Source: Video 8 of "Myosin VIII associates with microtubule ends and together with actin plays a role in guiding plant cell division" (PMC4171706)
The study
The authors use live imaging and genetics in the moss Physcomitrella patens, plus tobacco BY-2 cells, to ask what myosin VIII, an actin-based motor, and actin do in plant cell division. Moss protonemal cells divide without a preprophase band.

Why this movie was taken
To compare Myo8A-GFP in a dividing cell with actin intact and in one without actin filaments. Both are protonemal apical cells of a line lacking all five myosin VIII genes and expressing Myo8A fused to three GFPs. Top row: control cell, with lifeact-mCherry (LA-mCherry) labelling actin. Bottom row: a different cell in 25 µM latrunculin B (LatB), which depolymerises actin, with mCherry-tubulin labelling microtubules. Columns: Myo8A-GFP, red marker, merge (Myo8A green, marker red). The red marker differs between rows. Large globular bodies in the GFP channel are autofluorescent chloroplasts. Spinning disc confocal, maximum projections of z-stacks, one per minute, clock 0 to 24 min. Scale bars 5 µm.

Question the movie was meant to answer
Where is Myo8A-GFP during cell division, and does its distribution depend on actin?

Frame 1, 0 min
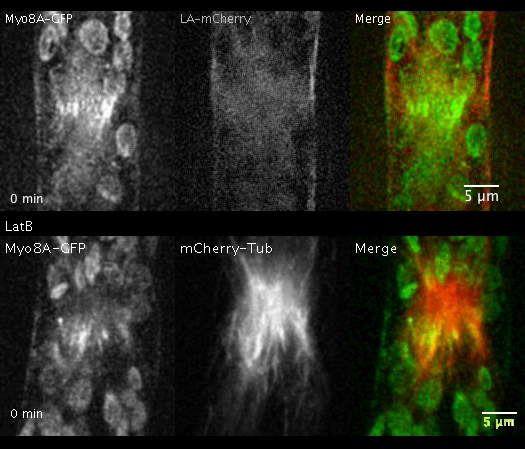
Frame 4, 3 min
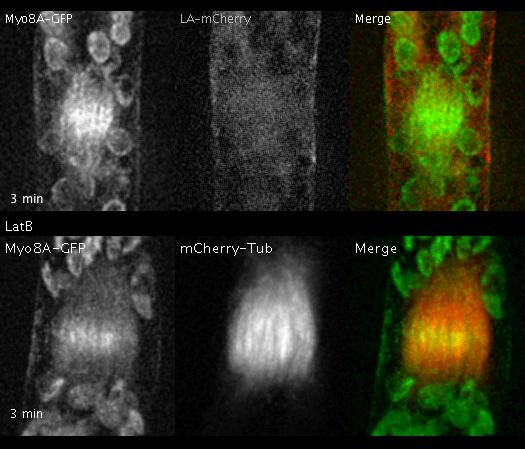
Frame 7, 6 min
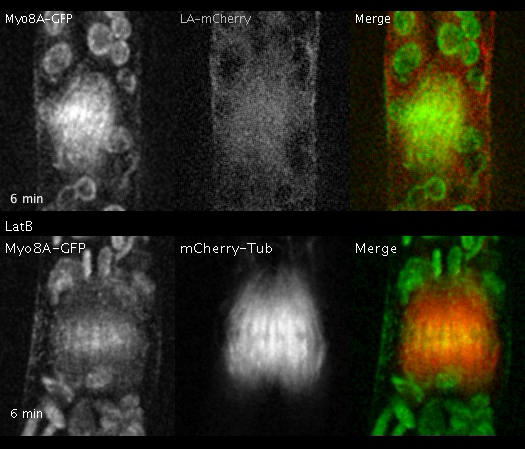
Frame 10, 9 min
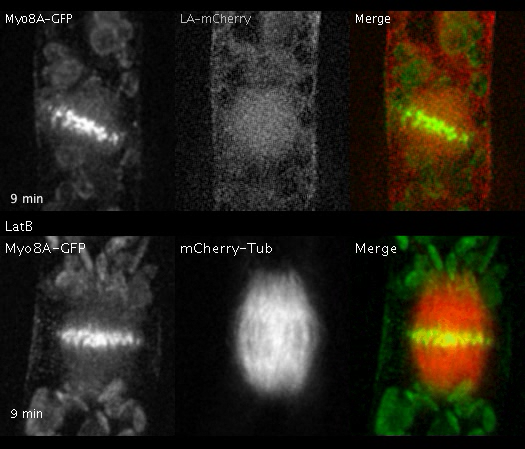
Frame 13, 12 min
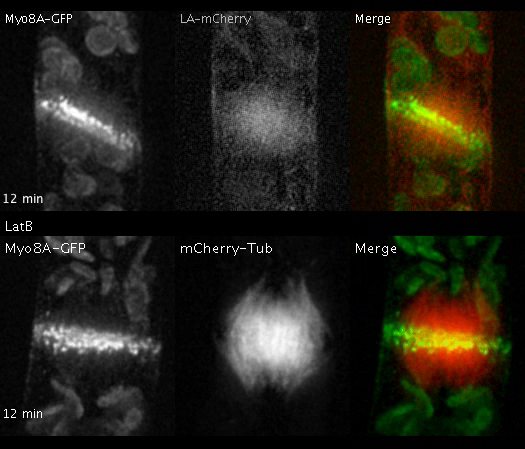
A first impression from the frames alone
Myo8A loosens along the spindle, then collapses onto the midzone within about two minutes. Before it focuses, Myo8A becomes more diffuse in both cells. It fills much of the barrel-shaped region in the control and fades into an even band in LatB at 5-6 min. It then condenses into a narrow line by 8-9 min while signal toward the poles falls. Such an abrupt change, also seen under LatB, looks more like a switch than gradual transport. One guess is that the motor or a midzone partner is dephosphorylated at anaphase onset, since MAP65-type crosslinkers are known to be controlled by cell-cycle phosphorylation.

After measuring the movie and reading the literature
Moss myosin gathers at spindle middle during anaphase
In all three moss apical cells measured, one of them without actin filaments, myosin VIII went from a broad spindle signal to a narrow band at the spindle middle over about three to five minutes as the spindle lengthened, which the authors already reported without timing it.

What cannot be tested comes first. No movie here marks chromosomes, microtubule overlaps or phosphorylation, and sampling is one frame per minute. Cause is therefore open.

What is seen is that Myo8A gathers at the spindle middle in 3 of 3 apical cells measured, one of them in latrunculin B. Band width falls from 4.43 to 2.29 um in the control (6-9 min), 3.86 to 2.43 um in latrunculin (7-9 min) and 3.57 to 2.14 um in Video 7 (6-10 min). Midzone over half-spindle signal rises to 3.70, 7.29 and 5.35. Video 3 agrees by eye, but cortical spots spoil its measurement. Actin independence rests here on one cell; the paper shows that filaments are gone at this dose.

Two parts of the first reading shrink. The loosening beforehand exceeds the bootstrap range in only 1 of 3 cells by ratio, and there it depends on choosing minute 1 as baseline, because minutes 0 and 2 overlap the low point. The loss toward the poles is largely display: chloroplasts and background dim in the same frames, and contrast was enhanced. Against chloroplasts, the half-spindle falls clearly only in the latrunculin cell. Total signal is flat in two cells and rises in one, so redistribution and recruitment cannot be separated.

In 2 of 2 cells with tubulin, the band forms while the spindle lengthens, 11.3 to 13.6 um and 12.0 to 13.7 um. This fits anaphase. It does not follow the amount of microtubule: tubulin at the equator relative to the half-spindle drops to 1.02 and 1.04 as Myo8A climbs, and the GFP to tubulin ratio rises from about 1.5 to above 4. That went against a simple density explanation. Binding to antiparallel overlaps or plus ends remains the likeliest cause, about 60%, because total tubulin does not report overlaps.

A phospho-switch could drive this, but it is not shown. Enrichment passes through intermediate frames over three to five minutes, although a faster trigger could hide between frames. The nearest plant protein, MAP65-3, needs Aurora phosphorylation to narrow, so dephosphorylation is not the only option.

The authors already state that Myo8A concentrates at the midzone during anaphase with or without actin, and Figure 6 prints the broad and narrow states of these cells. What remains is timing and the comparison with tubulin, in few cells. Imaging with overlap and histone markers at 5-10 s intervals, plus metaphase arrest, would decide between overlap binding and a cell-cycle trigger.

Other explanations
1. Cell-cycle phospho-switch on Myo8A or a midzone partner. For: timing in 2 of 2 tubulin cells, enrichment in the one LatB cell, and affinity relative to tubulin really changes. Against: no phosphorylation test in any movie; intermediate frames in 3 of 3 cells over 3-5 min, though one-minute sampling cannot exclude a sudden trigger. The nearest plant case, MAP65-3, needs Aurora phosphorylation to narrow, so the direction guessed is not secure. About 30%; not exclusive with overlap binding, which it could drive.
2. Redistribution from half-spindle versus new recruitment. Chloroplast-referenced total is about flat in 2 of 3 cells (control 9691 to 11593, 6-9 min; LatB 7102 to 7134, 7-10 min) and rises in 1 of 3 (Video 7 8192 to 14708, 6-11 min). Undecided.
3. Myo8A passively following microtubule density: contradicted in 2 of 2 cells. About 5%.
4. Display, focus or tilt artefact. Display exaggerates pole clearing, but within-frame ratio survives gain change. Background subtraction and unsharp mask may bias absolute widths. Z-projections and tilt removal limit focus and tilt. Under 3% as a full explanation.

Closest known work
PMC4171706 (source, opened): same movie and same conclusion, anaphase midzone concentration independent of actin. Left as new: minutes-scale timing, the weak loosening, and the rise of Myo8A relative to tubulin. These are detail.
PMC11074315 (opened, passages): Arabidopsis MAP65-3 is confined to the central-spindle middle at telophase and is broad when Aurora is reduced; same kind of focusing, different protein, and phosphorylation promotes it.
PMC5371999 (opened, passages): review of plant spindles; crosslinking makes the anaphase midzone and MAP65 keeps moss phragmoplasts bipolar; no myosin VIII localisation in passages read.
PMC3395808 (opened, passages): review of division-site kinesins under CDK and degradation control; no myosin.
PMC10620760 (abstract only): phosphorylation controls human PRC1-motor complexes.

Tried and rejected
Pole clearing from raw grey values: chloroplasts and background dim in the same frames. Width above background: unstable on broad profiles. Wide peak search: the peak wandered, narrowed in a check. LatB and Video 7 after about 13 min: the disc turns to face the viewer, so not used. Abrupt switch: intermediate frames in 3 of 3 cells. Microtubule density as sole cause: failed in 2 of 2. Video 3 as a clean fourth measurement: cortical puncta in the profile. Videos 5 and 12 as tests: both in cytokinesis. Loosening as a feature of both cells: exceeds the bootstrap range in ratio in 1 of 3 and depends on baseline frame.

